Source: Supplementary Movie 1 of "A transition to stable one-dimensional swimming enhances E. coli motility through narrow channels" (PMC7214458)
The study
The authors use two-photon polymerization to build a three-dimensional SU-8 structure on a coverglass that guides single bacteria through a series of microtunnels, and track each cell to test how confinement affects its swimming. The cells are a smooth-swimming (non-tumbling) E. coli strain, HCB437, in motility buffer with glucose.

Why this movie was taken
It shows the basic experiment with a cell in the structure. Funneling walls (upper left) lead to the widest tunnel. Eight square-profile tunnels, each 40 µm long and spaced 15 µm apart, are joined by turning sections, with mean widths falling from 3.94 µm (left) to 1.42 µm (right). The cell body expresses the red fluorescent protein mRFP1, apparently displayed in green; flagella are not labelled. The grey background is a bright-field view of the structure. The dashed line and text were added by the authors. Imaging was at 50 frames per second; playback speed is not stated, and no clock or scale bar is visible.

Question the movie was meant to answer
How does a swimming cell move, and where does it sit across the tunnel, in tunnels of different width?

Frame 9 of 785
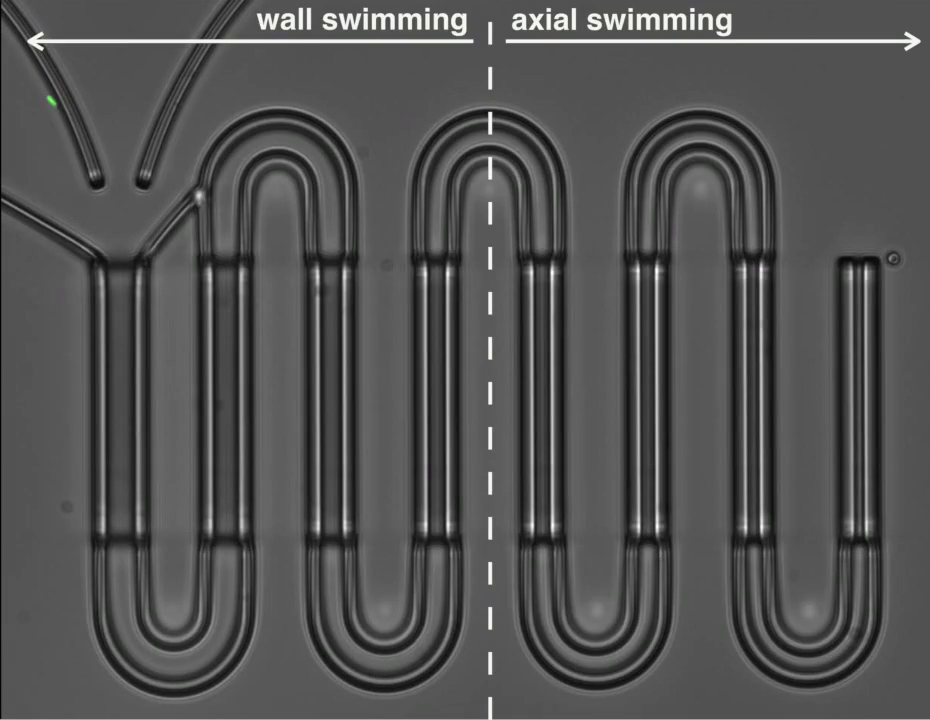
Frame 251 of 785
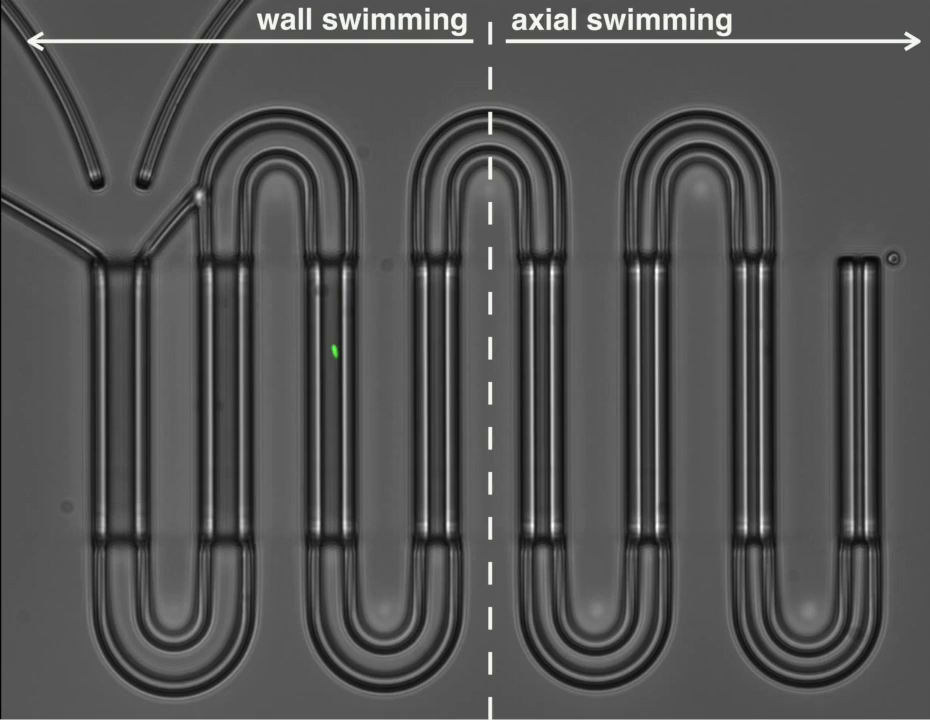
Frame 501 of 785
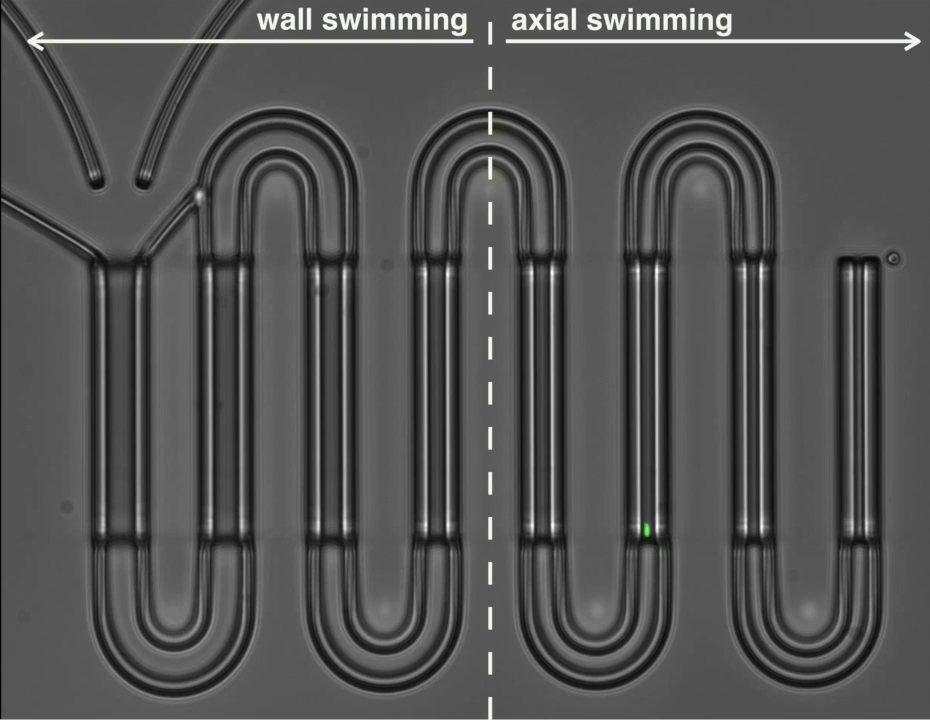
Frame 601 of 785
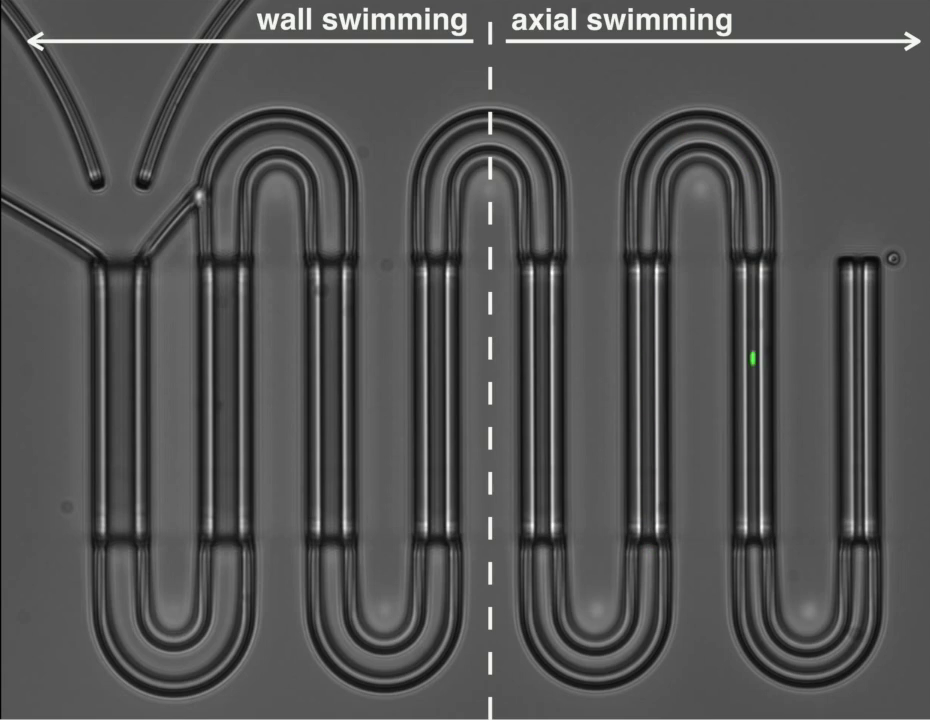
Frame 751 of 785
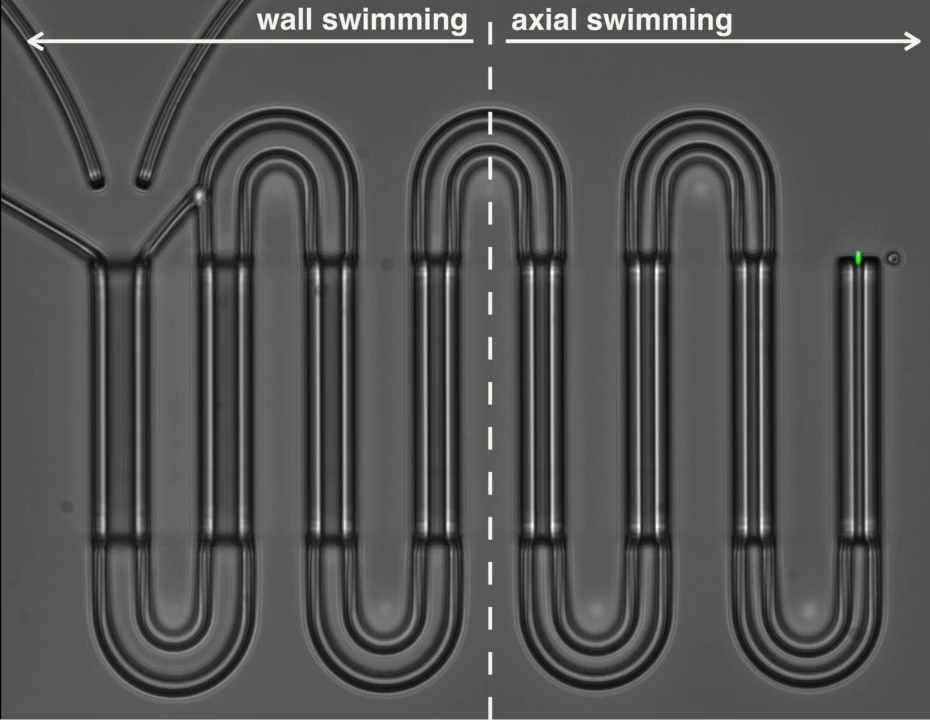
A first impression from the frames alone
The cell's off-wall speed nearly matches its best tunnel speed, so the gain in mid-width tunnels may mostly be relief from wall slowing. Seen, as measured in the notes: the cell swims at about 35 µm/s beside the funnel wall, 50-60 across the open gap and about 52 after leaving the structure. Inside, it swims at 42 in the widest tunnel, peaks near 63 in the fifth and falls to 27 in the narrowest. Inference: the widest tunnel holds this cell below its own off-wall speed, and the fifth exceeds that speed only modestly. Two effects could be mixed: loss of drag or nose-in contact when the cell leaves a side wall, and a true gain in propulsion from walls around the bundle. Comparing only with the widest tunnel would credit both to confinement. Caveats: one cell, a brief gap crossing, and unknown height above the glass.

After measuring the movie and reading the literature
Tunnel speed gain partly reflects leaving the wall
One bacterium swims fastest in a mid-width tunnel, where it moves off the wall to the centre, but two thirds of its speed gain came while it was still along a wall, and its 'open' speed was most likely measured on the glass floor, as the paper itself says of its cells.

What cannot be settled here comes first. The claim needs the same cell's speed in true bulk, its height and its bundle rotation. None is in the movie or paper. There is one cell and no second movie.

The ranking of speeds is real. Relative to its speed after exit, the cell swims at 0.79 in the widest tunnel, 1.27 in the fifth and 0.53 in the narrowest. The fifth is 16-37% above the exit speed and 5-21% above the brief gap crossing. In tunnels 1-4 the cell is off-centre and tilted; in 4 of 4 later tunnels it is centred and straight.

Two parts of the reading fail. Absolute speeds are about twofold too high: the track overlays the cell drawn every 0.3 s in Fig. 1b at about seven movie frames per interval. Exit speed is then about 25 µm/s, near the published 28.8±3.8. And the exit is probably not off-surface: the path is a 37-40 µm arc, clockwise from above once the flip is undone, as on solid glass. The authors say their free cells are trapped by the glass.

Is the gain mostly relief from wall slowing? In this cell the evidence is divided. For relief, speed falls by about a fifth inside tunnel 1 as the cell settles on the wall, and rises 15% when it moves to the axis. Against, about 67% of the gain comes in tunnels 2-4, still off-axis, with no widening of the estimated side gap and no loss of tilt. Lift from floor or corner is invisible. The overshoot on leaving the last tunnel, 1.25x here and about 1.5x in 100 cells, shows that confinement also raises thrust, at least at 1.4 µm.

The authors already treat both. They normalise every cell to its own free speed (Fig. 2a), attribute the increase to wall distance (r=0.56), show about 40% gain in wall-hugging cells and none in the opposite group (Fig. 3b), and test thrust separately (Fig. 5). Simulated on-axis cells slow with narrowing.

What is left is the absent bulk baseline. If surface swimming is 20% slower than bulk, as the paper cites, the mean tunnel peak of 1.1 would lie below bulk. That is arithmetic on others' number, not a measurement, and would refine rather than contradict a claim limited to weaker confinement. Three-dimensional tracking of the same cells would decide it. I score this low: a sensible caution, mostly answered in the source.

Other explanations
1. Relief dominates (the reader's idea): about 50% in this cell. For: tunnel 1 slowing on contact, the 4-to-5 step, published wall-distance correlations. Against: 67% of gain before release, no widening of side gap in tunnels 1-4, exit overshoot.
2. Thrust gain dominates and relief is minor: about 25%. For: gain while still on a wall; overshoot. Against: published gain depends on wall hugging; simulated on-axis cells get slower, not faster, as tunnels narrow (Supp. Fig. 7), though the authors say simulation does not match their thrust.
3. Changing contact, not distance (floor or corner lift, less nose pressure): can explain the rise in tunnels 1-4 as relief, but tilt did not fall there (9, 12, 13, 10 degrees); height is invisible. Not excluded.
4. Motor drift in time: about 5%. Equal-width control shows no trend, p=0.95. Gap and exit differ by 10%, but the gap has five steps.
5. Background flow: no tracers, not excluded; no sign of it.
6. Artefact: rejected for ratios, accepted for absolute speed.

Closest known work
PMC7214458 (opened; nearest, the source): same comparison in 100 cells, same relief explanation, plus thrust gain and the caveat that free speed is surface swimming. Left as new here: only this cell's tunnel-by-tunnel note that most gain precedes release, and the missing bulk baseline.
PMC8092623 (opened passages): E. coli among five species; no systematic velocity change with channel width for E. coli; two speed classes at walls. Population data, wider channels.
PMC13078776 (opened passages): E. coli in 6-44 µm lanes, speed about constant, clockwise surface circles; about chemotaxis.
PMC4438609 (opened passages): clockwise circling on no-slip walls, simulation; no tunnels.
Biondi and Männik results known only as cited in the source.

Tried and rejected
A check tunnel windows (wrong ends), redone in a check. 50 fps per movie frame, rejected by Fig. 1b overlay. Exit region as open fluid, rejected by text and arc. Gap as bulk baseline, rejected: five steps, unknown height. My own first-draft claim that most of this cell's gain is relief, withdrawn after a check. Searches found no paper tracking one cell in bulk, on a surface and on a tunnel axis; the search covers open papers only.

